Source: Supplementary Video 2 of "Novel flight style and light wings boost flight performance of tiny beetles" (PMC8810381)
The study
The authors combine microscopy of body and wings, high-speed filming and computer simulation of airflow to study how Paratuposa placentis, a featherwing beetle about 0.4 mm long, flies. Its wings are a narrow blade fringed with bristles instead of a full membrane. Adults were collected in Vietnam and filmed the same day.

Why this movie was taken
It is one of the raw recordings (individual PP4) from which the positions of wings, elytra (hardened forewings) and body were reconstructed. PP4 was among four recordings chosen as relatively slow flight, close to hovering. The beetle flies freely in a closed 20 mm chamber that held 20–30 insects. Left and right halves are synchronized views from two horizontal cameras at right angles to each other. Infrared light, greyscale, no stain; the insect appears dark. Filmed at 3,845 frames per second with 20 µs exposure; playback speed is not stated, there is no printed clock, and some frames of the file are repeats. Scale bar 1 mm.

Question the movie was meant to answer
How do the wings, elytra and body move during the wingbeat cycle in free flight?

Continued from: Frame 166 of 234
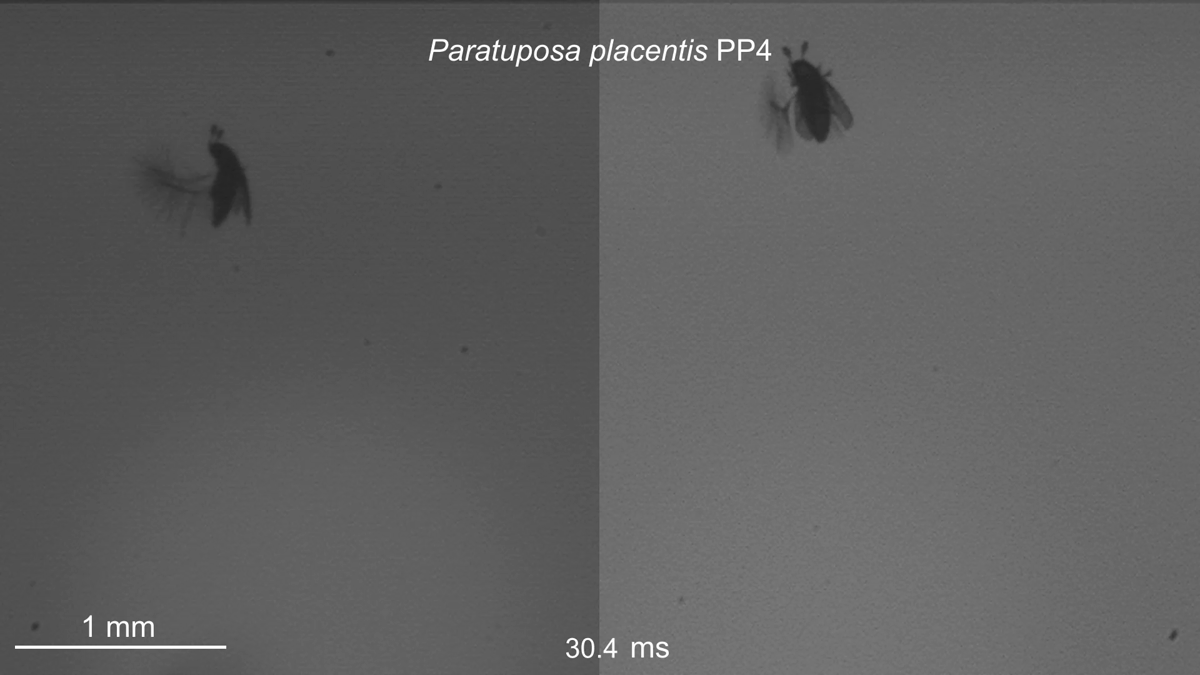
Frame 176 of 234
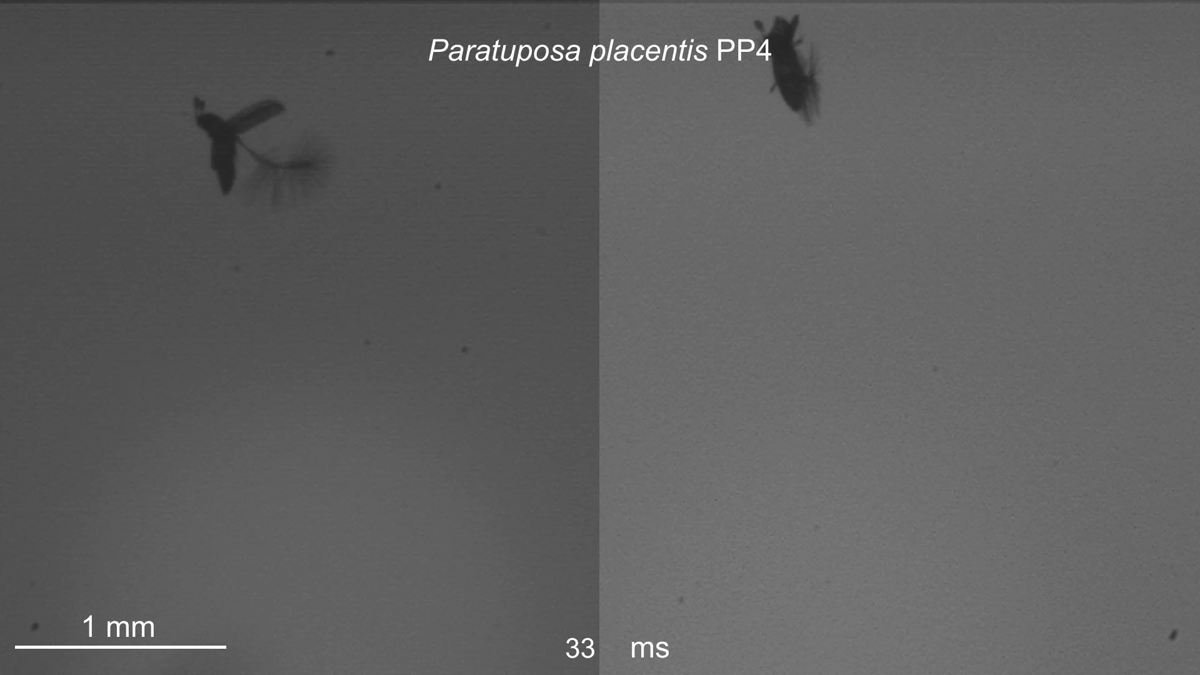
The beetle completes its sixth ventral recovery and makes a seventh anatomical upstroke, ending with the wings behind it. By 31.7 ms they open to roughly 120° beside the head, much as at 26.5 ms, extending the 5.2 ms period to six cycles. They row out and down by 32.2 ms and come together dorsally by 33 ms, where the side view shows stalk and wide fringe while the front view reduces them to a narrow streak. The wings again swap sides of the abdomen, fitting a yawed body.

The abdomen first swings 5–10° ventrally, finishing by about 30.9 ms, while the elytra are still low and reversing. They then turn about 70° between 31.2 and 32.2 ms, opposite to the sweep, and as they slow, the body pitches 15–20° in their sense. Slowing elytra may return angular momentum to the body, though wing drag could also turn it.

The body climbs about 0.14 mm. The abdomen tip rises slowest at 31.2–31.7 ms and fastest after 32.2 ms, consistent with lift regained during rowing, although pitching contributes. The horizontal path has also swung round: ventral drift, 0.24 mm in the first cycle, is down to about 0.03 mm per cycle, while sideways drift has grown from 0.16 to 0.25 mm.

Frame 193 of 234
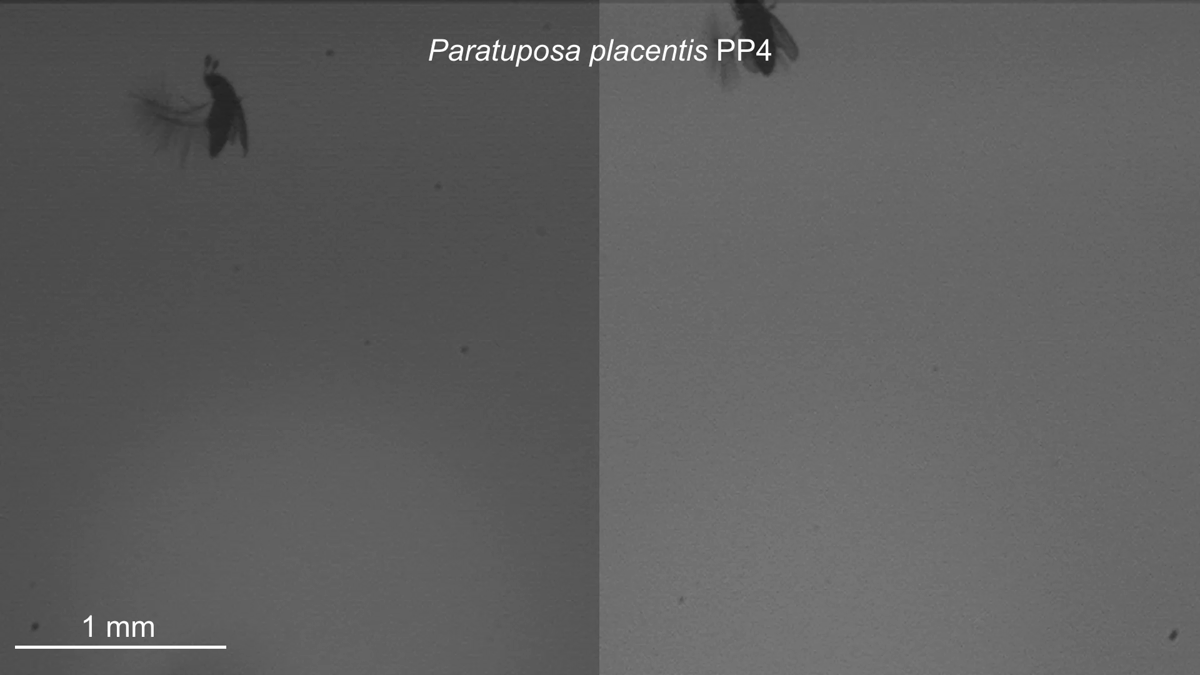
The beetle completes its dorsal recovery and seventh anatomical downstroke, the last stroke shown. From 33 to 33.8 ms the wide fringe climbs to elytral height. By 34.6 ms the wings spread to both sides in the front view, and at 34.9 ms the side view shows a streaky blade slanting upward and ventrally, as at 29.6 ms. By 35.4 ms the wings are low on the ventral side. Their two stalks, separate at first, then draw closer, as expected when the pair closes for ventral recovery. The match to 28.3–30.4 ms carries the 5.2 ms period to this stroke too.

The elytra stay raised until 33.8 ms, then fall through about 100°, mostly by 35.4 ms, opposite to the wings, while the body pitches back some 15°. This again fits inertial counterbalancing.

The body climbs about 0.17 mm, but not steadily: the abdomen tip slows to about 50 mm/s late in dorsal recovery, near 34 ms, then reaches about 85 mm/s in the sweep around 35 ms. This stroke therefore shows the same boost as earlier downstrokes, consistent with drag-based lift. The unchanging posture after 35.6 ms reflects repeated frames, not a pause in flight.

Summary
The beetle flies by rowing two bristled hindwings against air that is viscous at its scale, while its open elytra swing opposite to them. Each cycle lasts about 5.2 ms (roughly 190 beats per second, within the 140–210 known for featherwing beetles and their relatives [PMC12403095]). In the first, the wings sweep out, down and dorsally (0.3–1.3 ms), close behind the body and rise with their blades apparently aligned to their path (about 1.3–2.9 ms). They then sweep out, down and ventrally (3.1–4.2 ms), before closing and rising in front (about 4.4–5.2 ms). Drag on both broadside sweeps probably supports the body, and slipping the blades upward edge-on probably limits the loss. The elytra swing up with the first sweep and down with the second, while the body pitches about 20°. This pattern repeats with little change through nearly seven cycles, to 35.6 ms. The beetle climbs about 2.2 mm, near 63 mm/s, so individual PP4 is flying slowly but rising, not hovering.

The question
The movie answers this clearly for the order and relative phase of movements, partly for their geometry. Wings make two downward power sweeps and two upward recoveries per cycle, as reported across featherwing beetles [PMC12403095]. The spread at 16.1 ms begins the dorsal-going sweep, 7.5 ms shows dorsal recovery with elytra raised, and 25 and 35.4 ms show ventral wings with elytra lowered. The elytra rotate almost 100° up and back each cycle. The body tilts head-ventrally as they rise and back as they fall, and the last 5–10° of its return comes while they reverse beside the abdomen. Blade angle is only inferred from paired views, best at 24.4 and 29.6 ms; blur, yaw and lean prevent exact measurement by eye. Forces and torques are not visible.

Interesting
The two recoveries differ: the dorsal one lasts about 1.6 ms, the ventral about 0.8 ms. Midway between antennae and abdomen tip, climb eases only from about 65 to 55 mm/s dorsally, roughly what gravity alone would remove. It falls from about 95 to 40 mm/s from the end of the downstroke through ventral recovery, several times more. Faster upward travel may cost more drag, but stopping the falling elytra would also pull the body down then. The slowing is clear, the cause uncertain. Tracking the centre of mass, elytra included, and simulating each recovery would test it.

The elytra turn opposite to the wings every cycle, yet the body still pitches. They may act as inertial counterweights that only partly cancel the wing torque. The phase is certain, the function probable. Simulations with fixed or massless elytra, or flights after trimming them, would test it.

The beetle drifts about 1.6 mm horizontally while climbing, and this path turns by roughly 50°: ventral drift fades from 0.24 to 0.03 mm per cycle while sideways drift grows from 0.16 to 0.25 mm. The head leans toward that side in the front view, and the wings in dorsal recovery, first hidden behind the abdomen, come to show beside it, so the body also yaws a little. Tilting the stroke force may steer it. The turn is clear, but chamber air may move, so the cause is a guess. Comparing three-dimensional body tilt with acceleration across flights, with airflow traced by particles, would test it.

